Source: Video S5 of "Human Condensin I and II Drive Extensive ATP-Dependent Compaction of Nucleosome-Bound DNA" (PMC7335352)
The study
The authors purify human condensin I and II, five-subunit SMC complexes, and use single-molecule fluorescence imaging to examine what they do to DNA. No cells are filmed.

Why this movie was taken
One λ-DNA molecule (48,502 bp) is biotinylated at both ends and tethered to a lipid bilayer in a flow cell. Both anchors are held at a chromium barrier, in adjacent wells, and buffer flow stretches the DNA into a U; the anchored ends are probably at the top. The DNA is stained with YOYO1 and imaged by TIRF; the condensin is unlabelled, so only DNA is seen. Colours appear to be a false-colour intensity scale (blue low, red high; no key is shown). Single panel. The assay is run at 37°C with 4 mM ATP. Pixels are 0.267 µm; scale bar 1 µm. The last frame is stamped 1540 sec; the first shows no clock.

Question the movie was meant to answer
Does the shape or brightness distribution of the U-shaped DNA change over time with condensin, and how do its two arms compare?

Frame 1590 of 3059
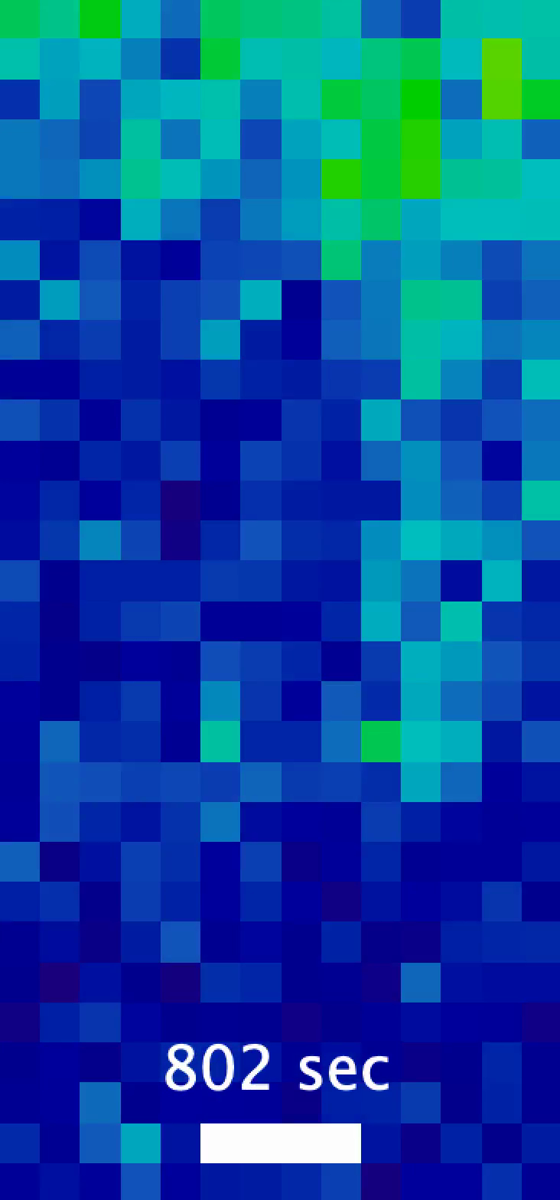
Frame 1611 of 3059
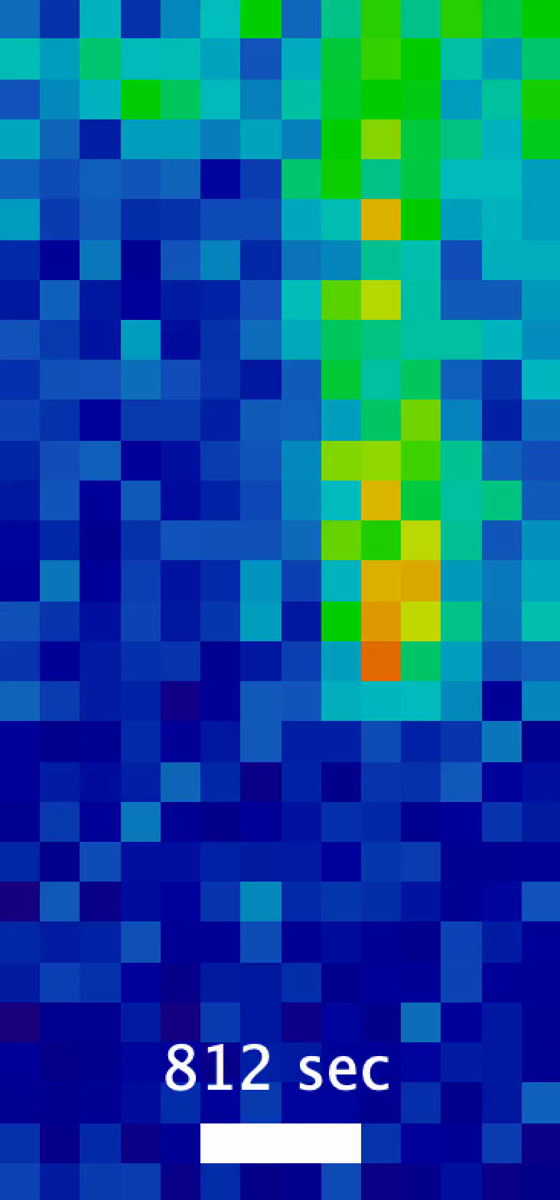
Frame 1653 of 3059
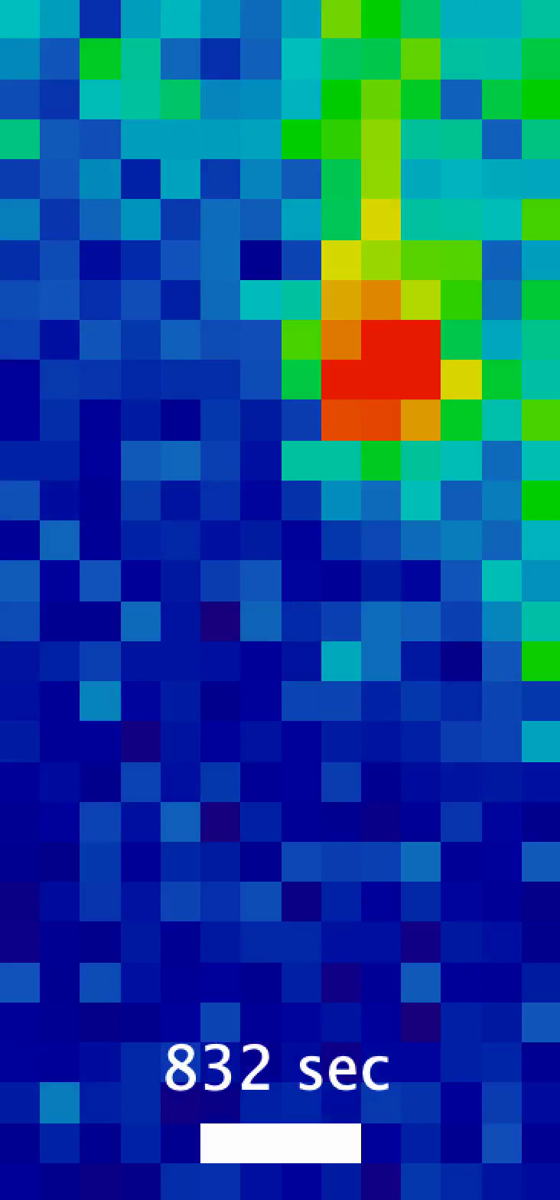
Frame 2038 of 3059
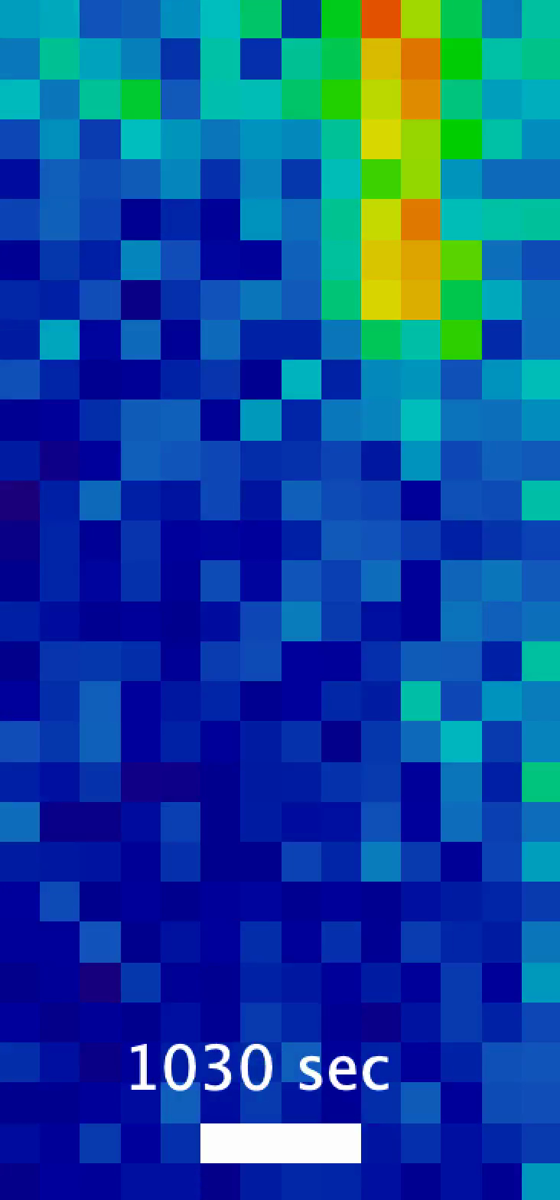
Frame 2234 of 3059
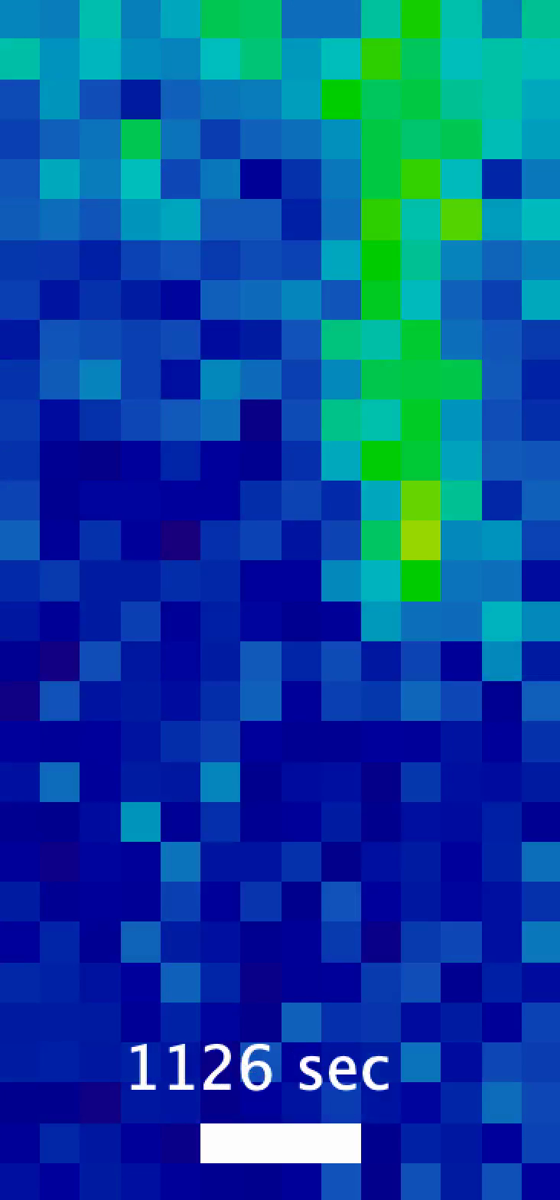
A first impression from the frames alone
One minutes-long compaction that closes in seconds and opens several times more slowly. Seen: the bend retreats about 2 µm in about 8 s (824-832 sec), reaches the barrier, stays within about 2 µm until about 1080 sec, then pays out at roughly 0.05 µm/s and recovers about 3.5 µm by 1136-1184 sec. Established: a free, flow-stretched λ-DNA relaxes in about a second or less, so passive recoil alone should not hold for 4 minutes. Inference: a protein-like constraint formed suddenly and was lost gradually. A single knot or loop opening under flow should accelerate as more DNA is exposed to drag. A nearly steady release, slightly faster at the end, suits many contacts yielding in turn, or slip opposed by continued reeling. This is one event on one molecule, without a control.

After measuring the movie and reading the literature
DNA compacts quickly, stays folded, then pays out slowly
One flow-stretched DNA molecule was drawn up to its anchor in about 14 seconds, stayed folded for about four minutes and then lengthened again over about a minute, which matches the compaction and "gradual reversal" by condensin that the source paper already describes.

What cannot be tested comes first: this is one event on one molecule, condensin is unlabelled, and there is no matching control movie. The movement of the DNA is seen; its cause is inferred.

The molecule hangs in flow with its far end about 4.9 µm from the image top. Between 824 and 838 s the end is drawn up to 2.05 µm. It stays short for about four minutes, then lengthens from 1.76 µm at 1078 s to 4.70 µm at 1136 s. The first reader's event is real, though recovery was about 2.9, not 3.5 µm. Closing ran at 0.19 and payout at 0.043 µm/s, and these overall rates hold at five thresholds.

The proposed cause needs changing. Closing was a steady retreat at close to the paper's median speed for condensin I on U-shaped DNA, 0.208 µm/s, not a constraint that formed suddenly. The tail during the hold resembles the loops extended by flow in Figure S2. Figure 4A is closer still: labelled condensin I rises to the barrier, stays for minutes with DNA hanging below, then moves away from it. None of 278 U-shaped control molecules compacted.

A flow pause is unlikely. DNA at the right edge kept its signal when our molecule closed, and a stretched signal persisted later. It weakened at 1118-1138 s, however, and that DNA is clipped and changes at about 905 s, so constant flow is not proved.

Payout is roughly linear. A quadratic is no better; cubic and pause fits are slightly better, and the pause fit was chosen afterwards. Slip, backward motion and separate release of two complexes remain possible. Many condensins are less likely: the paper saw more than two bleaching steps in 0 of 29 and 0 of 21 cases. The arms are not resolved after about 147 s, so the topology is unknown. The 46 s binding half-life of labelled condensin I sits awkwardly with a four-minute hold.

The slow-opening ratio did not repeat. In Video S6, two short episodes opened only 1.9 and 1.5 times slower than they closed, and S7 and S8 reopened almost abruptly.

The paper counts gradual reversals (Figure 7B) but left negative velocities out of its plots, and Figure 5B stops at 63 s. Smc5/6 loops also end by single-step release or gradual shrinking. This is a clear single example of a known behaviour; its only addition is one pair of rates.

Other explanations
1. Flow pause: about 4% as the cause. Against: the neighbour stays stretched through closing and part of the stretched signal persists through payout. Caveat: the dip at 1118-1138 s.
2. Sudden passive constraint then many contacts yielding in turn (first reader): about 15% as the release mode. For: near-linear payout. Against: closing ran at motor speed; where counted, compaction involved one or two bleaching steps and never more (0 of 29 in Figure 4H, 0 of 21 in Figure 5H). Labelling is about 70%, so a higher number is not strictly excluded.
3. Two condensins or two loops letting go separately: about 30% as the release mode. For: two bleaching steps are common (8 of 29, 10 of 21, read by eye); weak pause evidence (p = 0.023). Against: that fit was chosen afterwards and noise is 0.13 µm.
4. Slip or backward motion of one complex: about 45% as the release mode. For: Figure 4A, where labelled condensin itself moves away from the barrier. Against: no label here.
5. Anchor movement or sticking at the barrier: about 7% as the main cause. For: the molecule jumped sideways at about 147 s. Against: it returned in the same columns to within 0.3 µm. Sticking could lengthen the hold and is untested.
6. Collapse without condensin activity: about 2%; 0 of 278 controls.

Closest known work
Nearest: PMC7335352 (the source, opened). Same: assay, compaction rate, flow-extended tail, hold at the barrier, gradual reversal as a counted class; Figure 4A is close to the whole sequence on single-tethered DNA. Different: no reversal rate, and no account of this event on doubly anchored DNA. Left as new: one measured closing/payout pair.
PMC10132971 (Smc5/6, opened): after a plateau, loops are released in one step (39%) or by gradual shrinking (32%, n = 202). Same pattern; different SMC complex.
PMC5709735 (yeast condensin, opened): compaction reversed by high force, smoothly and without discernible steps; cites Strick et al. 2004 (not opened) for spontaneous reversal by Xenopus condensin I.
PMC7316503 (opened by keyword): stalling of loops in Xenopus extract; no slow release in the passages read.
PMC7793625 and PMC7295573: search abstracts only.

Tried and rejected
Flow failure: argued against, not fully excluded. Threshold artefact: five thresholds agree on overall rates, not on the late speed-up. Simple accelerating payout: not preferred over a line. Stepped payout: marginal and post hoc. A general slow-opening ratio: did not repeat in S6. Conserved DNA signal: not shown. A published reversal rate for human condensin: none in the papers retrieved. Only every sixth file frame was available, so about a third of the unique 2 s samples were not tracked.

